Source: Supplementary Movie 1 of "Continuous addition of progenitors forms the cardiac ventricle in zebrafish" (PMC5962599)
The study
The authors made transgenic zebrafish with reporters driven by 3.2 kb of upstream regulatory DNA from tbx1, a cardiopharyngeal gene. They use live light-sheet imaging, lineage tracing and FGF inhibition to study where heart progenitors are and how they reach the heart.

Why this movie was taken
It is part of the basic description of the tbx1 reporter, compared with a reporter for the lateral plate mesoderm (LPM), the tissue that includes heart progenitors. A living tbx1:EGFP;drl:mCherry embryo, with no treatment stated, was imaged by panoramic light-sheet microscopy from 8 to 15 hours post fertilization (about 70% epiboly to mid-somitogenesis). Green is tbx1:EGFP; magenta is drl:mCherry, which labels the LPM at these stages. Single panel: the embryo surface is unrolled into a flat Mercator map, so shapes can be distorted; dorsal view, anterior to the left. Stacks were taken every 2 min; 1 s of movie is stated as about 30 min. No scale bar is given.

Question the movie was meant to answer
Where and when does each reporter appear, and how do the two domains relate to each other over time?

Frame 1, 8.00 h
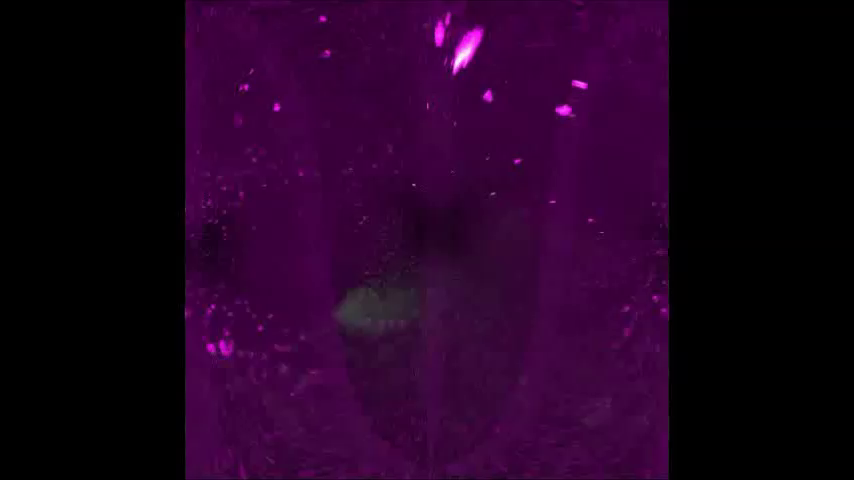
At about 70% epiboly the embryo is a gastrula: its cell sheets are spreading over the yolk while mesendoderm internalises at the margin, converges toward the dorsal midline and extends along it. From other work, cells of the ventral and lateral margin give rise to LPM, which later forms bilateral stripes yielding heart, blood, vessel and kidney progenitors. The drl reporter marks this LPM broadly, and during gastrulation also marks some endoderm-fated cells [PMC6710290]. Tbx1 is a T-box transcription factor of the cardiopharyngeal program, linked to pharyngeal tissue and later-added heart cells, so its reporter should pick out a more restricted territory. Filming both tests whether tbx1 regulatory activity arises within, beside or outside the LPM, and when.

At this moment neither reporter outlines a recognisable progenitor field. The drl channel shows diffuse background and scattered bright spots, with no continuous band of LPM cells; the isolated spots could be debris or autofluorescence. The only tbx1:EGFP candidate is a faint, wedge-shaped patch in the anterior half, pointing anteriorly and lacking cellular detail. It could be early reporter activity, perhaps in anterior mesendoderm, or yolk background. Because fluorescent proteins must accumulate and mature, mCherry usually more slowly than EGFP, weak signal does not exclude earlier promoter activity. Organised, moving cells would settle it.

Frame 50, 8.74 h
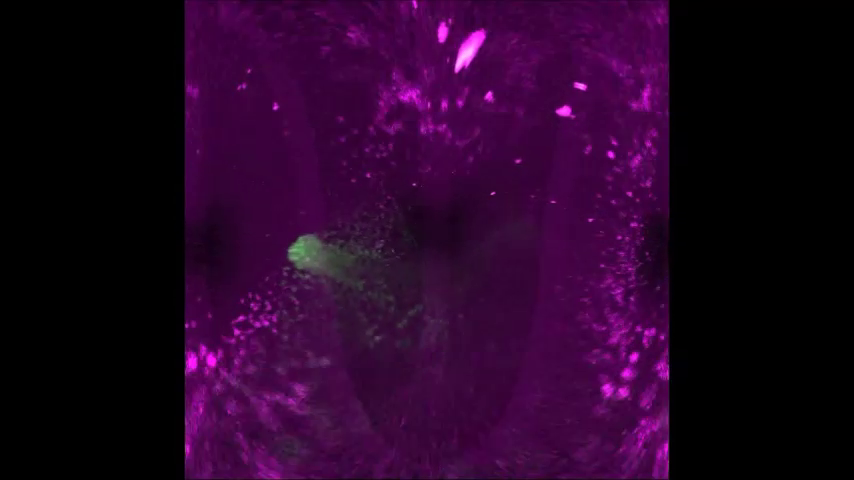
Both reporters now mark real cells, and they mark largely different ones. The midline tbx1:EGFP patch has brightened into a dense, cell-textured cluster with a rounded front and a fainter trailing tail, so it is not yolk background. An advancing midline mass is what anterior axial mesendoderm, probably prechordal plate, forms in other zebrafish gastrulae. That would make this early activity mostly non-cardiac.

On both flanks, drl:mCherry cells have grown brighter and more numerous but remain separate, not yet a stripe. They are probably early LPM, although drl reporters elsewhere also mark early endoderm [PMC6710290]. Paler cells near the cluster carry some of both signals, perhaps through co-expression, or because the flattened map superimposes layers.

The cluster advances slowly at first, then is swept anteriorly and sideways after about 8.5 h. On an embryo about 0.7 mm across, that sweep reaches roughly 15 µm/min, against about 2.3 µm/min for prechordal plate in other embryos [PMC4339552]. Neighbouring drl cells move with it as parts of one rigid turn would, so the whole embryo is probably rotating at about 2° per minute, and this far outweighs migration. The brightest isolated spots stay fixed, as debris would, but many lateral spots I called possible debris are moving cells.

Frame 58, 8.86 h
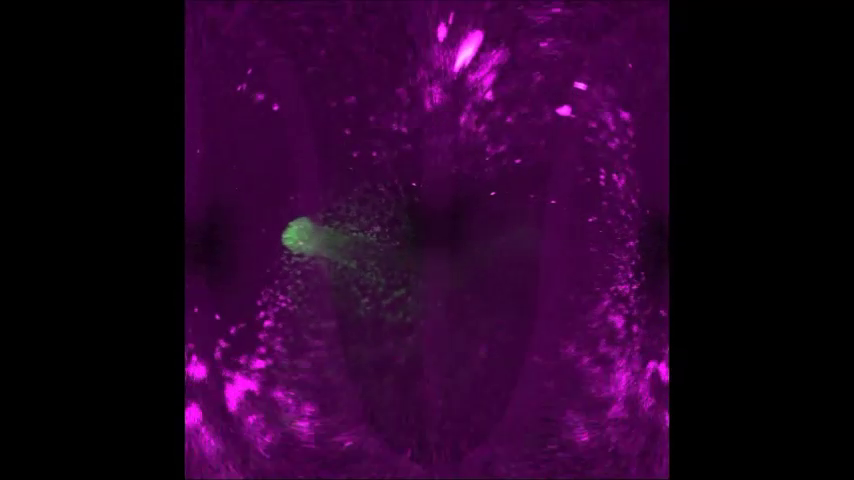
The embryo is turning as a whole: a single rigid rotation of about 2° per minute would account for some three-quarters of all cell movement in these seven minutes. The tbx1:EGFP cluster shifts anteriorly and sideways, while drl:mCherry cells on both flanks and beyond sweep along in a coordinated pattern past bright spots that stay fixed. On a typical embryo the cluster's shift is about 11 µm/min, roughly five times the prechordal plate's own pace elsewhere [PMC4339552].

Beneath the turn, the drl cells of both flanks close on the dorsal midline, each by about 0.3° per minute, or nearly 2 µm/min. A rigid turn cannot bring both sides inward, so this is probably LPM convergence, already under way and hidden by the larger motion.

The relationship between the domains survives: the cluster keeps its compact, rounded front and fainter tail, and bright drl cells stay outside it. On one flank, drl cells now line up as a looser-to-denser file leading away from the cluster, still individually separate. Early convergence could produce this, with the changed projection adding to it. Neither reporter clearly gains a new domain.

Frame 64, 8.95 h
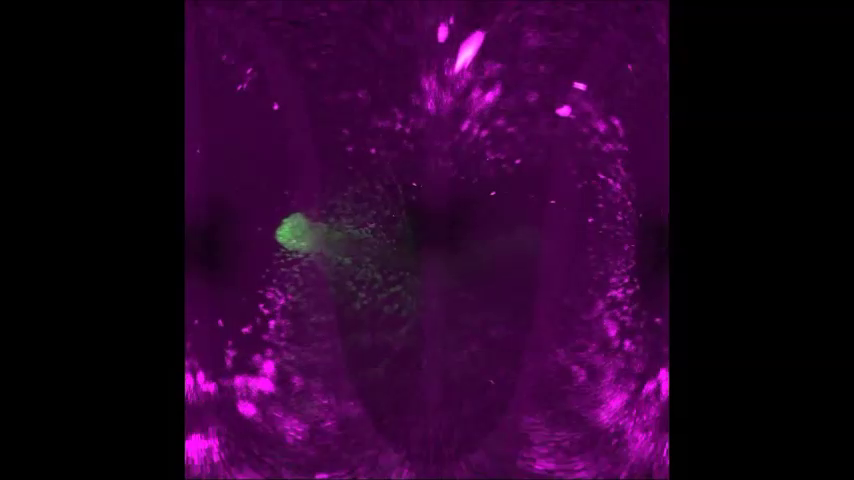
The embryo keeps turning, but at well under half its earlier rate, and the turn now explains only about half of the cell movement in these five minutes. The rest includes steady closing of drl:mCherry cells on the dorsal midline from both flanks, again about 0.3° per minute each, probably LPM convergence. The brightest isolated spots stay put.

The tbx1:EGFP cluster edges anteriorly and slightly sideways. On a typical embryo it covers about 6 µm/min, more than twice the prechordal plate's pace elsewhere [PMC4339552]. The turn supplies roughly half of that, and what remains is close to the known migration rate, so real advance is likely.

The cluster now looks like a denser, grainier knob on a narrower neck, as expected if its cells stay cohesive, though refocusing could do the same. The drl file on its flank survives the changing projection, which favours a real arrangement of cells. Its cells have not fused into a stripe. Farther out, a bright drl patch resolves into separate blobs within minutes; with map stretching so strong there, this is probably a changed view, not cells dispersing. No new lineage domain appears.

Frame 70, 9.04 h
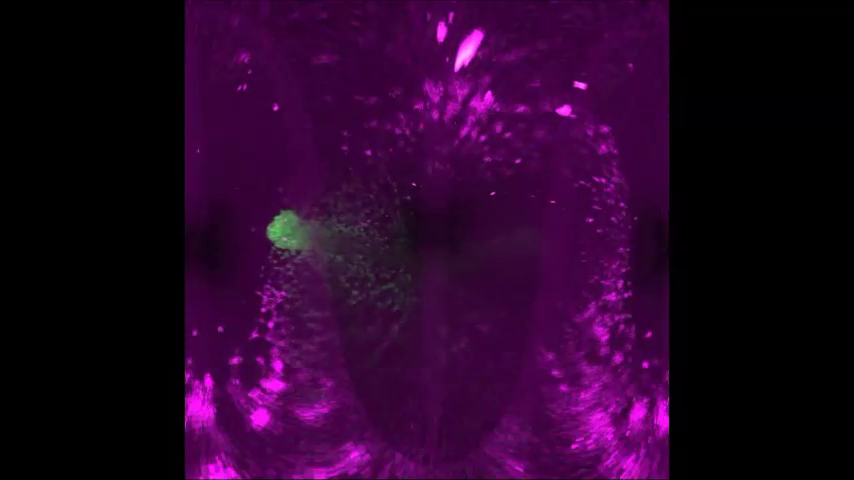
The embryo as a whole is still turning, now mainly by tipping along its head-tail axis, and neither reporter gains a new domain. The tbx1:EGFP cluster edges anteriorly and the posterior drl:mCherry band shifts the same way, whereas axis extension alone should carry the two apart. This tilt accounts for about two-thirds of the movement. On a typical embryo the cluster covers some 7 µm/min, of which the tilt would supply about 5, leaving an advance near the prechordal plate's known 2.3 µm/min [PMC4339552]. It stays compact and rounded, as a cohesive group would.

Beneath the tilt, both drl flanks go on closing toward the dorsal midline by about 0.3° per minute, as converging LPM would. The bright cells far out on one flank that slide posteriorly can belong to the same flow, because near the map's outer edge a path from the ventral side to the dorsal side runs around the embryo's lateral side.

The drl file beside the cluster persists as individual cells. Farther out, its bright patch opens into an arc of blobs, probably from the changing projection.

The pale, doubly labelled cells flanking the cluster's tail drift anteriorly too, still scattered rather than packed. Early endoderm cells disperse like this in other zebrafish gastrulae, and many carry drl reporter then [PMC6710290], so endoderm is a reasonable guess, though LPM or overlapping layers remain possible.

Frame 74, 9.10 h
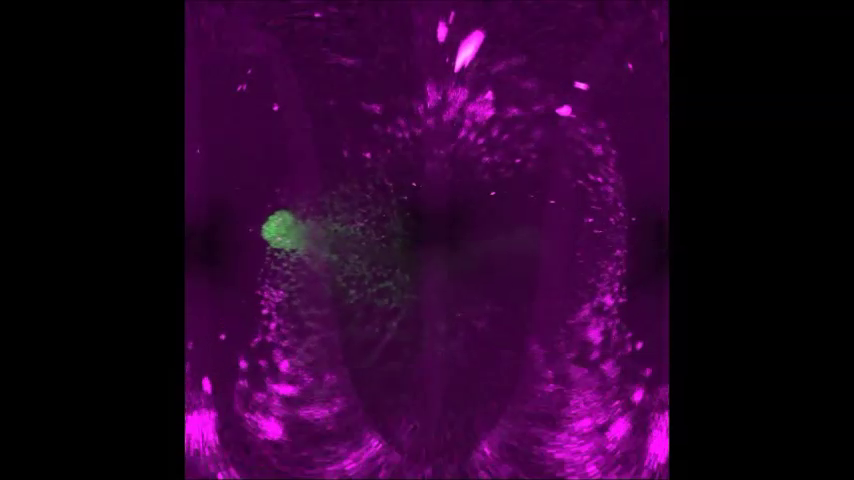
The drl:mCherry cells of both flanks are converging on the dorsal midline, each by about 0.3° per minute, while a tilt of the whole embryo accounts for only about half of the movement in these four minutes. On the cluster's own flank, bright cells far out slide posteriorly and away from the midline, and those farther back move anteriorly and outward. If the map's outer edge is the embryo's lateral side, these meeting paths are what ventrally placed LPM precursors should follow as they round that side on the way to the dorsal surface. Outward movement on the flat map can therefore be convergence.

The tilt tips the head-tail axis forward, so the tbx1:EGFP cluster and the posterior drl band both shift anteriorly. It supplies roughly two-thirds of the cluster's 6 µm/min, and the remainder is close to prechordal plate pace elsewhere.

The domains keep their arrangement, with none gained or lost: the cluster stays compact, the drl file still leads away from it as separate cells, and the pale, doubly labelled cells remain scattered. The outer arc of blobs is carried along largely intact.

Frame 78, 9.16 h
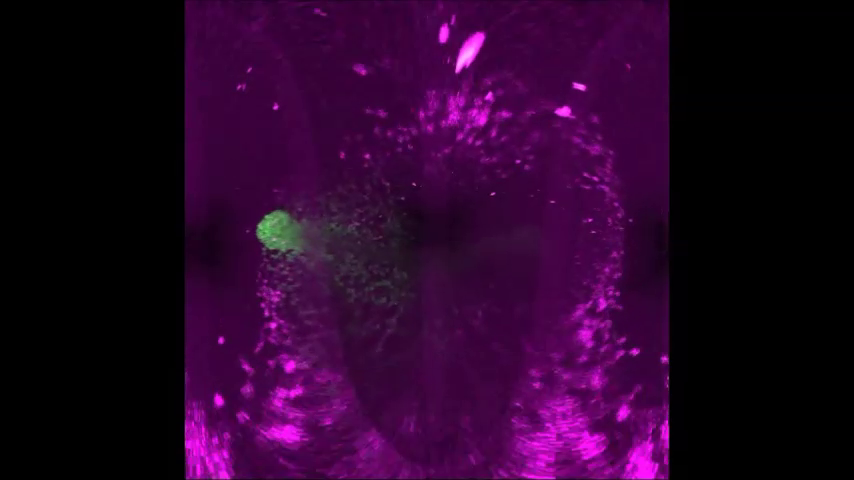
Convergence of the drl:mCherry cells and a forward tilt of the embryo now contribute about equally over these four minutes. On the flank opposite the cluster's drl file, drl cells shift toward the midline, while many on the file's own flank shift away from it on the map. A roll could give this one-way sweep, but it would drive cells beyond the lateral side back toward the ventral side. Instead, once the whole-embryo turn is discounted, both flanks close on the dorsal midline by about 0.35° per minute, roughly 2 µm/min. Cells at the map's outer edge are then probably rounding the embryo's lateral side, not newly switching on the reporter.

The tbx1:EGFP cluster again edges anteriorly, partly carried by the tilt, remaining compact and largely free of strong drl signal. Behind it, separate drl cells form a loose, uneven horseshoe running along the flanks and across the posterior. This fits LPM precursors arising around the embryo's margin [PMC6710290], with the early tbx1 domain near its anterior opening. The pale, doubly labelled cells remain scattered, and neither domain clearly expands.

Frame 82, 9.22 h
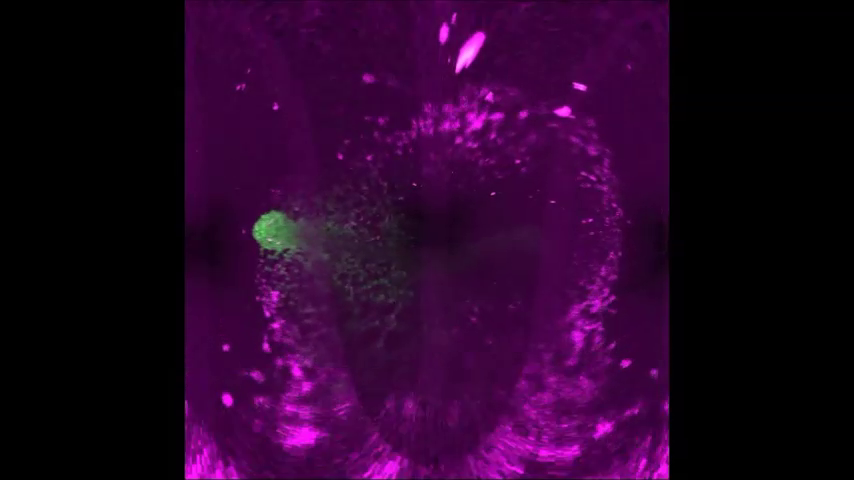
The drl:mCherry cells go on converging dorsally from both sides, and this is now the larger part of the movement, with the residual tilt accounting for little more than a third. On the flank opposite the file, drl cells shift toward the midline. On the file's own flank, the anterior and posterior groups swing toward each other and outward, while signal enters between them at the map's edge and faint patches there edge toward the midline. One rigid roll should instead drive those groups apart as the opposite flank moves inward.

If the map wraps the whole embryo, cells from its ventral side must cross that edge to reach the dorsal side, so the entering signal is probably transported cells, not new expression. Stretching exaggerates the motion near the edge; measured around the embryo, each flank closes by only about 0.3° per minute, roughly 2 µm/min, the same pace as earlier.

The tbx1:EGFP cluster keeps edging anteriorly, compact and largely separate from strong drl signal. No tbx1 domain has yet appeared within the LPM.

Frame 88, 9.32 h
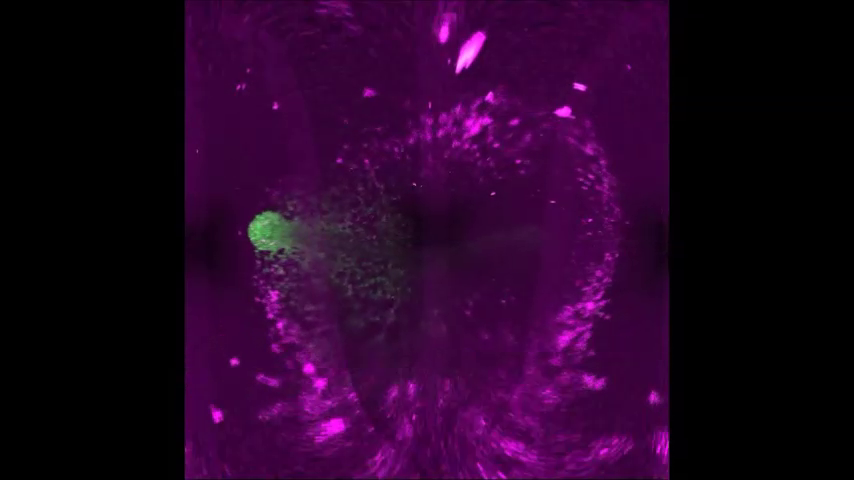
The drl:mCherry cells are still converging dorsally from both sides, and this interval strengthens that reading. On the file's flank, outlying cells near the anterior and posterior ends of the map slide outward, the groups inside them swing toward each other, and signal between them advances toward the midline. If that edge represents the embryo's lateral side, this is one route: cells travel from ventral to lateral to dorsal. Signal fading at the map's corners then probably reflects transport, not reporter loss.

On the opposite flank, drl cells also edge toward the midline, and faint streaks now enter beyond them. Inward motion on both flanks is hard to obtain from rigid turning alone, although some turning persists, and edge stretching exaggerates the speed.

The tbx1:EGFP cluster advances slightly anteriorly, still rounded and cohesive. On a typical embryo it covers nearly 4 µm/min, above prechordal plate pace elsewhere [PMC4339552], and the fading tilt probably supplies more than half of that. The file beside it remains separate cells, with no clear new tbx1 domain inside the drl territory.

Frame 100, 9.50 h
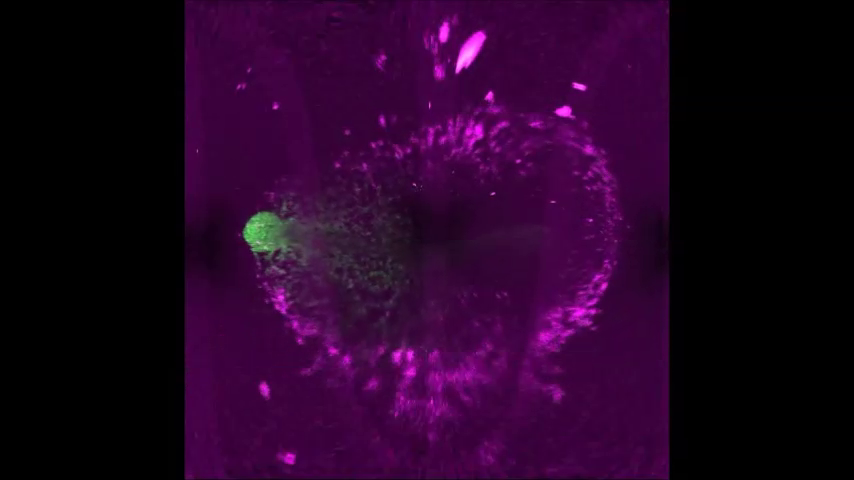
The drl:mCherry cells are gathering from a dispersed field into a recognisable LPM-like band, as expected when lateral and ventral mesoderm converges dorsally late in gastrulation. On the file's flank, a steady inflow brings the streaming signal in from the edge to join separate cells as a compact lateral group, while the territory outside it empties. The file itself draws inward and narrows, and the posterior cells pack more tightly. On the opposite flank, cells seem to edge inward less, but the trunk midline drifts toward that flank too, so the embryo is rolling slightly; allowing for this, the two sides converge about equally, near 2 µm/min each. Two outlying spots still slide outward, consistent with the ventral-to-lateral route. Epiboly may contribute, and the map exaggerates speed near its edges.

The earlier horseshoe is now a nearly continuous, still uneven outline, opening anteriorly beside the tbx1:EGFP cluster. That cluster advances slightly, at roughly prechordal plate speed for a typical embryo, and stays cohesive. The drl file meets its flank, but contact is not co-expression: no clear tbx1 domain has appeared within the band. The pale, doubly labelled cells stay scattered and do not join this packing, which modestly favours endoderm.

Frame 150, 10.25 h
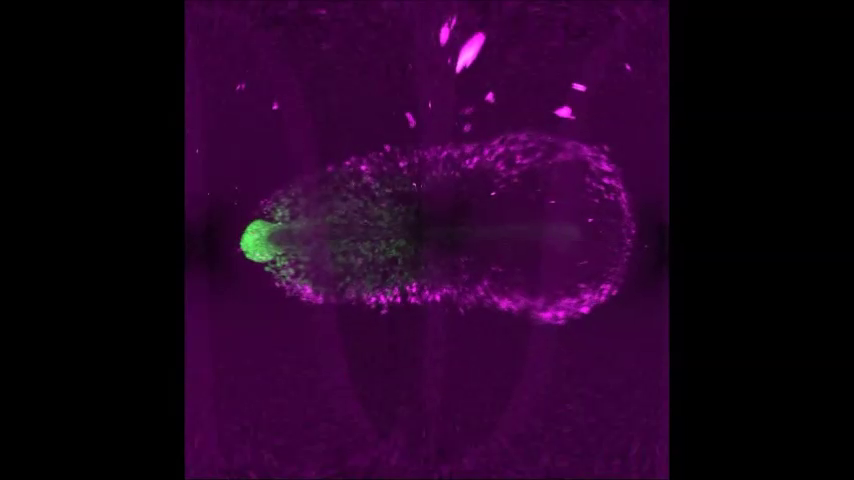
The LPM is converging from both sides at the end of gastrulation, and its drl:mCherry cells now form a slender, continuous band around the embryo. The file's flank appears to move in much faster, but the trunk midline itself drifts toward the opposite flank by about 9°, while the tbx1:EGFP cluster at the head end shifts the other way. The embryo is therefore slowly rolling about its long axis, and this accounts for most of the asymmetry; both flanks really converge, perhaps the file's somewhat more, and more slowly than before about 9.75 h. Outlying cells on both sides also travel inward, and one that probably slid outward earlier now swings toward the band, supporting the ventral-to-lateral-to-dorsal route. The outline narrows and its posterior arc shifts backward while the cluster stays anterior, as convergence and extension predict.

That cluster changes from a ball to a cap with a hollowed rear face, much as prechordal plate becomes the crescent-shaped polster, the future hatching gland, in other zebrafish embryos.

Scattered, weakly tbx1:EGFP-positive cells are drawn together, becoming denser and more evident behind the cap and medial to the drl band. They could be endoderm or early cardiopharyngeal mesoderm; in other embryos sox17-marked endoderm also ends up medial to a continuous drl band at this stage [PMC6710290]. The domains now abut, but overlap is unresolved. The tbx1 cells' straight posterior limit follows a dark map seam, so may not be biological.

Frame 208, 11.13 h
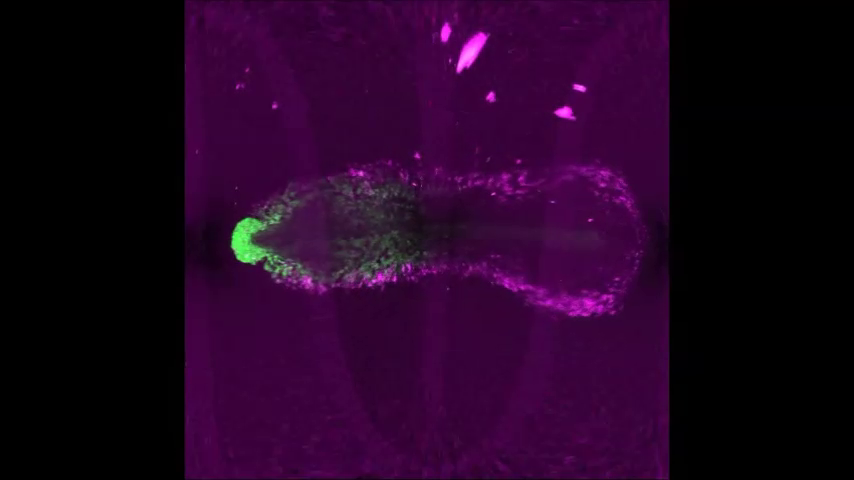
The LPM is still converging as the embryo passes from gastrulation into early somitogenesis, and it narrows unevenly. The drl:mCherry bands draw together by roughly a third at the trunk but less around the tail end, turning an oval into a waisted outline. Outlying cells on one flank also close on their band, quickly before about 10.7 h and then more slowly. The cap moves anteriorly and the posterior arc backward, as convergence and extension predict. The arc also thins at the midline, through cell spreading or poorer imaging there.

The tbx1:EGFP cap is now a clear crescent, strengthening the polster interpretation. Behind it, the weaker tbx1 cells brighten and flank a tbx1-poor midline wedge, probably reflecting both reporter accumulation and crowding. They now meet and intermingle with the anterior drl band, where pale cells suggest co-expression, although stacked endoderm and LPM could look alike. The posterior drl band lacks evident tbx1 signal, so any shared territory is anterior, as expected for cardiopharyngeal progenitors. The tbx1 domain's straight posterior limit still tracks the seam.

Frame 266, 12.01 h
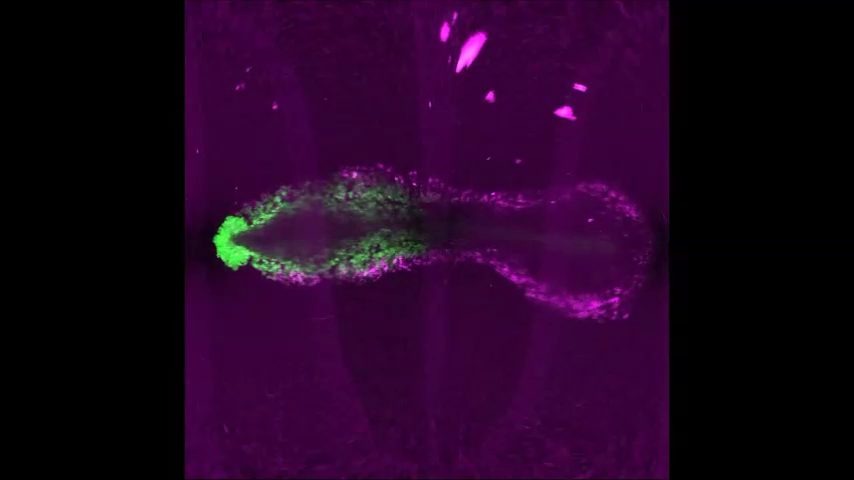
The anterior mesendoderm is sorting into left and right territories as the axis elongates, with tbx1 activity increasingly bilateral. The weaker tbx1:EGFP cells condense and brighten into two sheets, and the tbx1-poor midline wedge extends back between them. Medial cells may be moving outward, or the thickening neural primordium, expected at this stage, may hide them, so the clearing alone does not prove migration.

Strong drl:mCherry stays mainly along the sheets' outer edges, with pale cells persisting where the two mix. This side-by-side arrangement fits a partly shared anterior LPM border with a more medial tbx1 population. That population could be endoderm or head mesoderm, since later zebrafish embryos express tbx1 in both pharyngeal tissues [PMC4197720], and overlap with drl is still unresolved. Strong drl without tbx1 still marks the posterior LPM.

The drl bands narrow by roughly another third at the trunk but little around the head sheets, sharpening the waist. The polster-like tbx1 crescent advances steadily until about 11.7 h, then at less than half that pace, and broadens sideways, while the posterior arc shifts slightly backward and becomes fainter.

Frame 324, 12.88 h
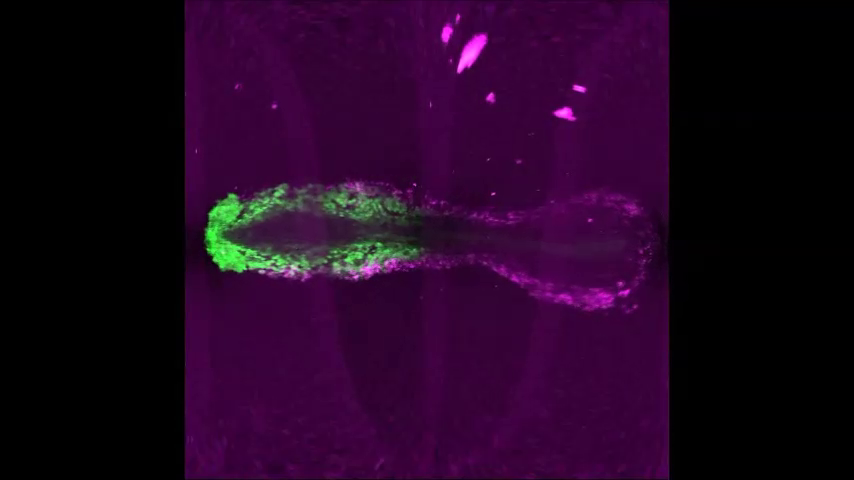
The head mesendoderm is now drawing toward the midline while tbx1 activity strengthens. The two tbx1:EGFP sheets brighten steadily and compact, and the inner edges of both move medially behind the eye-level part of the wedge, so outward migration, which I considered earlier, is unlikely to be clearing the midline now. The thickening neural primordium remains a better guess. The flank opposite the early file appears to move inward most, but the trunk midline shifts with it by about 6–7°, so the whole embryo is rolling back about its long axis and the two sides probably converge about equally.

The drl:mCherry bands converge with the sheets, narrowing by about a quarter at the trunk and less at the head and tail. Strong drl alongside the sheets is reduced to a thinner outer rim with pale cells at the border. LPM cells may be co-expressing tbx1, lying under or over tbx1 endoderm, or simply being outshone by brighter EGFP, so overlap stays unresolved. Posterior LPM still lacks evident tbx1 signal.

The crescent widens by nearly half and advances slightly. It seems to widen only toward one flank, but at this far end of the head the same roll would carry it sideways, so the true spread is probably more even. Its arms now join the sheets in a near-continuous horseshoe, as expected for a polster spreading around the head's front.

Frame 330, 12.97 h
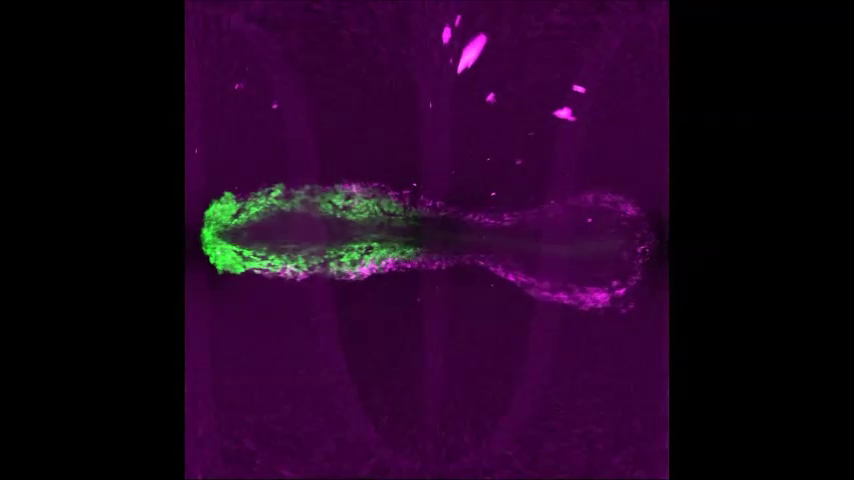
The whole embryo tips slightly along its head-tail axis over these five minutes, and its tissues hold their arrangement. The tbx1:EGFP crescent, the two sheets behind it, the trunk drl:mCherry bands and the posterior arc all drift anteriorly by the same amount, about 3°, whereas axis elongation should push the tail end backward. A rigid tilt therefore accounts for nearly all of the movement, and the crescent does not outrun the sheets.

What remains is local and small: the crescent's two arms edge further apart, as a polster moving around the head would do, while the sheets keep their shape.

Neither reporter gains territory. Strong drl still rims the sheets with pale cells at the border, and the posterior LPM remains without evident tbx1 signal, so co-expression is no better resolved. Convergence is too slow to measure here.

